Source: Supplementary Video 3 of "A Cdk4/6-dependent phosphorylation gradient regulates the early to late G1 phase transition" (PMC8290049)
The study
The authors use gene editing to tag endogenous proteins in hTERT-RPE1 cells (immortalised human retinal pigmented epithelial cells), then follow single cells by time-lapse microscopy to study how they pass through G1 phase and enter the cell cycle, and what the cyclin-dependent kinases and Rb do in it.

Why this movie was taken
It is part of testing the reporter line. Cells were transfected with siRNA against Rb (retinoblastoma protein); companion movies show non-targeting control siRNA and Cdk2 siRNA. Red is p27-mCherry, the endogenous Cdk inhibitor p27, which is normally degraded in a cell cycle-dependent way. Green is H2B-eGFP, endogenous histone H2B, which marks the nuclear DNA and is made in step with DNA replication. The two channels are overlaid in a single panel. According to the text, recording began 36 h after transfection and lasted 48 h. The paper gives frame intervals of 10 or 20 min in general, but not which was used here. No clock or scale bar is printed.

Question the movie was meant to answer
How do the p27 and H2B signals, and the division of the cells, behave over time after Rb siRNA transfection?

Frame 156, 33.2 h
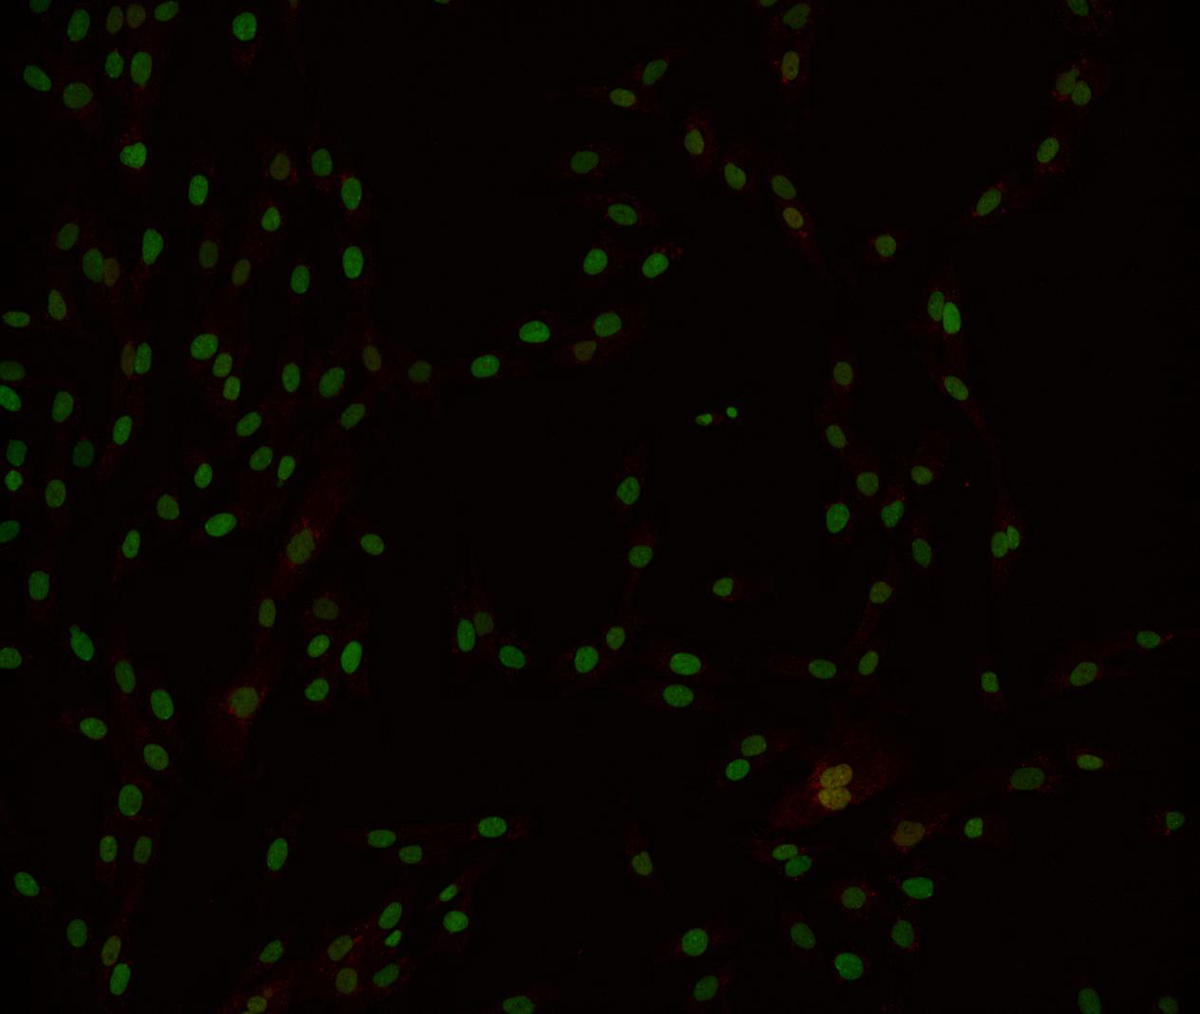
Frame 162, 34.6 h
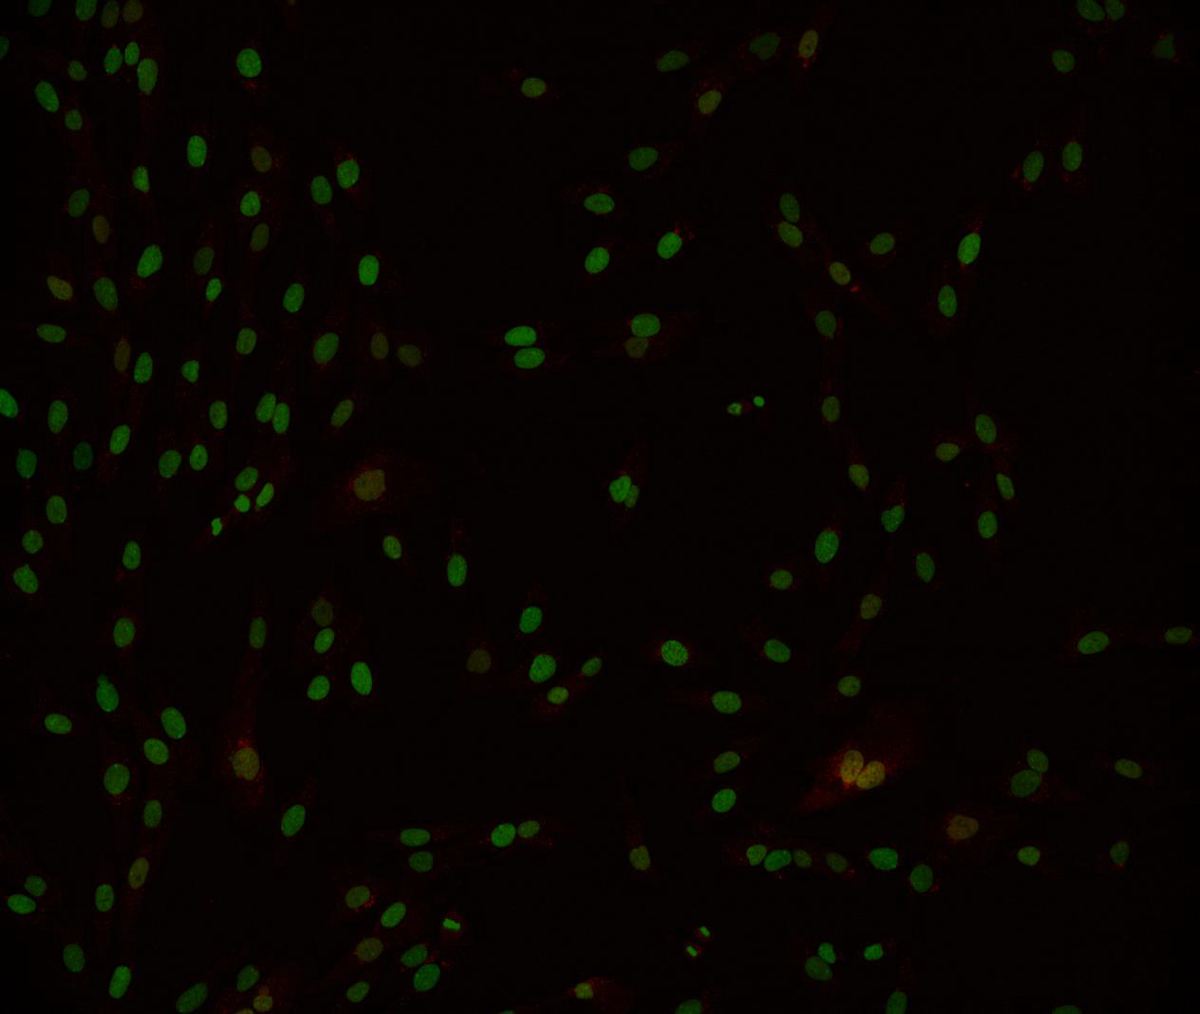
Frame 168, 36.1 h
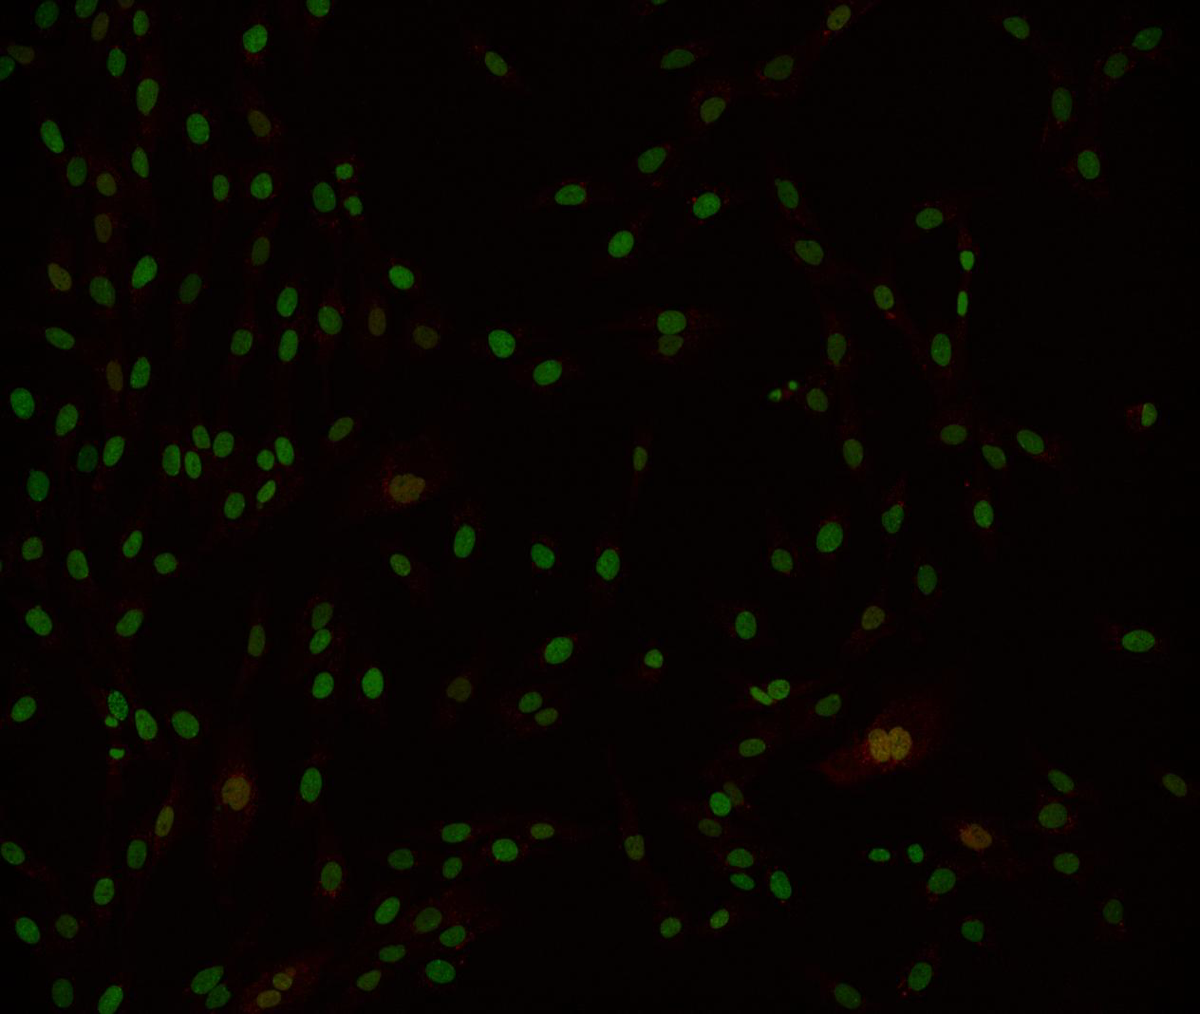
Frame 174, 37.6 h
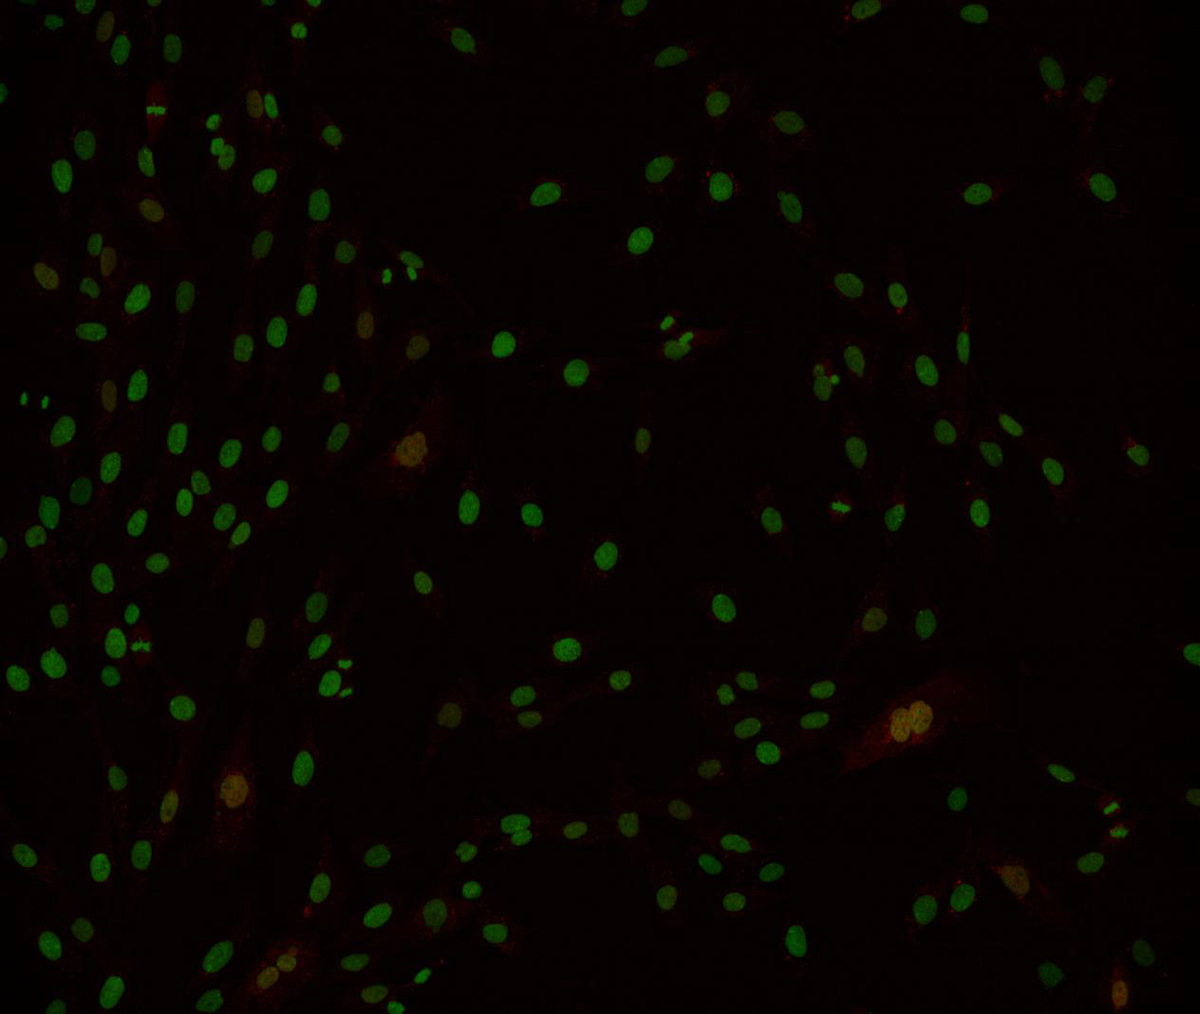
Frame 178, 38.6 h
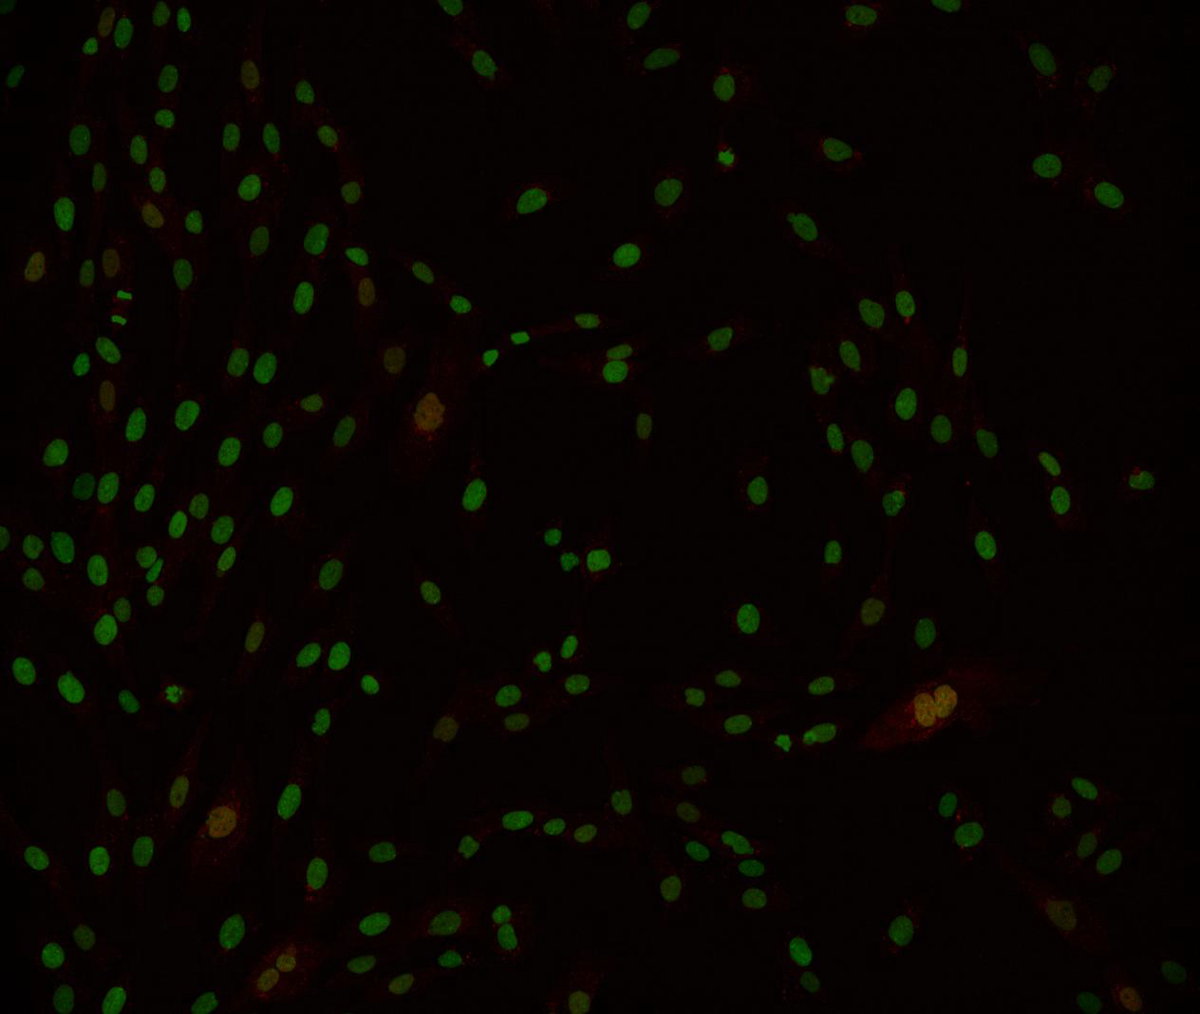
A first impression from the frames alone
Sisters from one binucleate division split into opposite p27 fates. Seen: both daughters start with similar H2B and rebuild p27 to similar ratios by about 38 h. The upper loses p27 from about 42 h as its H2B rises about 1.6-fold, while the lower keeps p27 to 48 h. Inference: with equal siRNA history, unequal chromosomes, centrosomes, damage or p21, or chance near a Cdk2-p27 switch, could separate them. Local density also differs as they move apart.

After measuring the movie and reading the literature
Two sister cells leave G1 at different times
In the one two-nucleus division followed, one daughter lost the cell-cycle brake p27 and gained histone (a sign of DNA replication) while its sister still held p27 when filming stopped; sisters are already known to differ like this, although the late one also carried a tiny stray speck of nuclear marker.

What happens is real, in one pair of sisters (1 of 1 binucleate division followed). Its cause is untested: the movie has no marker of p21, damage, Cdk2 activity or Rb, and it ends before the late sister's fate is known.

A cell with two nuclei, p27-high for most of the movie, finally lost p27, doubled its H2B and divided at frames 146-149 on a single bipolar plate. Its daughters had H2B totals within 2% and rebuilt p27 in step, with ratios of 1.41 and 1.42 at frame 174. From about frame 190 the upper daughter's p27 fell to 19 grey levels and its H2B rose 1.7-fold. The lower daughter's p27 drifted only from 52 to 45 and its H2B did not rise. Other p27-high cells in the same frames stayed red, so bleaching or display changes are excluded.

'Opposite fates' goes too far. The upper cell entered about 50 frames after division and the lower was followed for 67, so the proven delay is about 17 frames. The parent stayed p27-high for at least 95 frames and still divided.

Splits also occur without Rb siRNA or a binucleate parent: automatic tracking flagged 7 of 53 control pairs, at least three clear by eye. Against this, none of the 26 other Rb-siRNA pairs was credibly discordant by the same test, and the target pair itself was still matched at that time point. The tracking makes swaps, so these counts do not compare treatments. A p27-based reporter study already describes such daughters in 3T3 cells, 1-15 h apart (PMC8703172). The source paper's Rb plots pool cells, and keyword reading found nothing on sisters.

One detail the first reader missed: some chromatin lay off the plate at frame 146, and the p27-retaining sister then carried a compact H2B spot, 15-23 grey levels above background, in 13 of 24 sampled frames, including all 11 between 165 and 195. The other sister never exceeded 9.0 in 19 frames. The spot was not scored in the remaining 11 frames, some because it touched the nucleus. It looks like a micronucleus and makes mis-segregation a concrete rival to chance, but one pair cannot separate them. The lower sister was also slightly more crowded within 150 px.

Hours are uncertain; comparison with Fig. S1H suggests frames nearer 20 min. The useful test is to score micronuclei, p21 and H2B onset in many sister pairs, in control and Rb siRNA, filmed for longer.

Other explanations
1. Mis-segregated chromatin or damage holds the lower sister in G1, for example by p53/p21 (about 18%). For: off-plate chromatin at frame 146; H2B body in 13 of 24 sampled frames of the p27-retaining sister, 0 of 19 of the other. Against: n = 1; body not scored in 11 of 24 frames; no damage marker; upper nucleus also lobed; siCTRL sisters split too, though whether they carry micronuclei was not checked.
2. Local density (about 4% alone; could contribute). Neighbours within 80 px at frames 182-216: 2-4 upper, 2-5 lower. Within 150 px: 11-14 upper, 12-18 lower, so the lower sister is somewhat more crowded just when they split. No causal test.
3. Unequal Rb knockdown after division. Not testable; siRNA history is shared. Low.
4. Large ploidy difference. Against: H2B 2% apart at frame 153; a one-chromosome change cannot be seen.
5. Tracking or imaging artefact. Under 2%.

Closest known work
PMC8703172 (opened), nearest: an mVenus-p27K- reporter shows two daughters of one mitosis differing, one degrading the reporter and cycling while the other stays; seen in '20-40% of 3T3 cells entering G0', 1-15 h apart. Same: sister split read by p27 loss. Differs: ectopic mutant p27, 3T3 and prostate cancer cells, no Rb siRNA, no binucleate parent, no micronucleus in the passages read. What is left as new: a single example with endogenous p27, Rb siRNA, a binucleate parent, and a stray H2B body in the late sister.
PMC554097 (opened): argues that tetraploidy itself does not cause G1 arrest. Does not compare sisters after a binucleate division in the passages read.
PMC5364389 (abstract only): S-phase damage in mothers drives p21 and G1 arrest in daughters.
PMC5355243 (abstract only): bipolar divisions of binucleated cells show raised nondisjunction (asbestos); no p27.

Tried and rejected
Nearest-neighbour track of the upper daughter jumped; replaced by anchored segmentation with outlines inspected. Parent frame 40 (53,230) is out of line and upper frame 214 merged a touching nucleus; both ignored. Automatic sister pairing contains swaps, has no measured error rate and was not shown to recover the target pair, so its counts are rough and give no treatment comparison. The one siRb pair flagged discordant lies at the bottom edge and includes a binucleate cell; not counted. A check returned no output. Density and gross H2B inequality were tested: the first is slightly higher round the lower sister, the second is absent. Not done, and no calls left: micronucleus scoring in other sister pairs, search for other binucleate divisions, sister scoring in Videos 2 and 4.

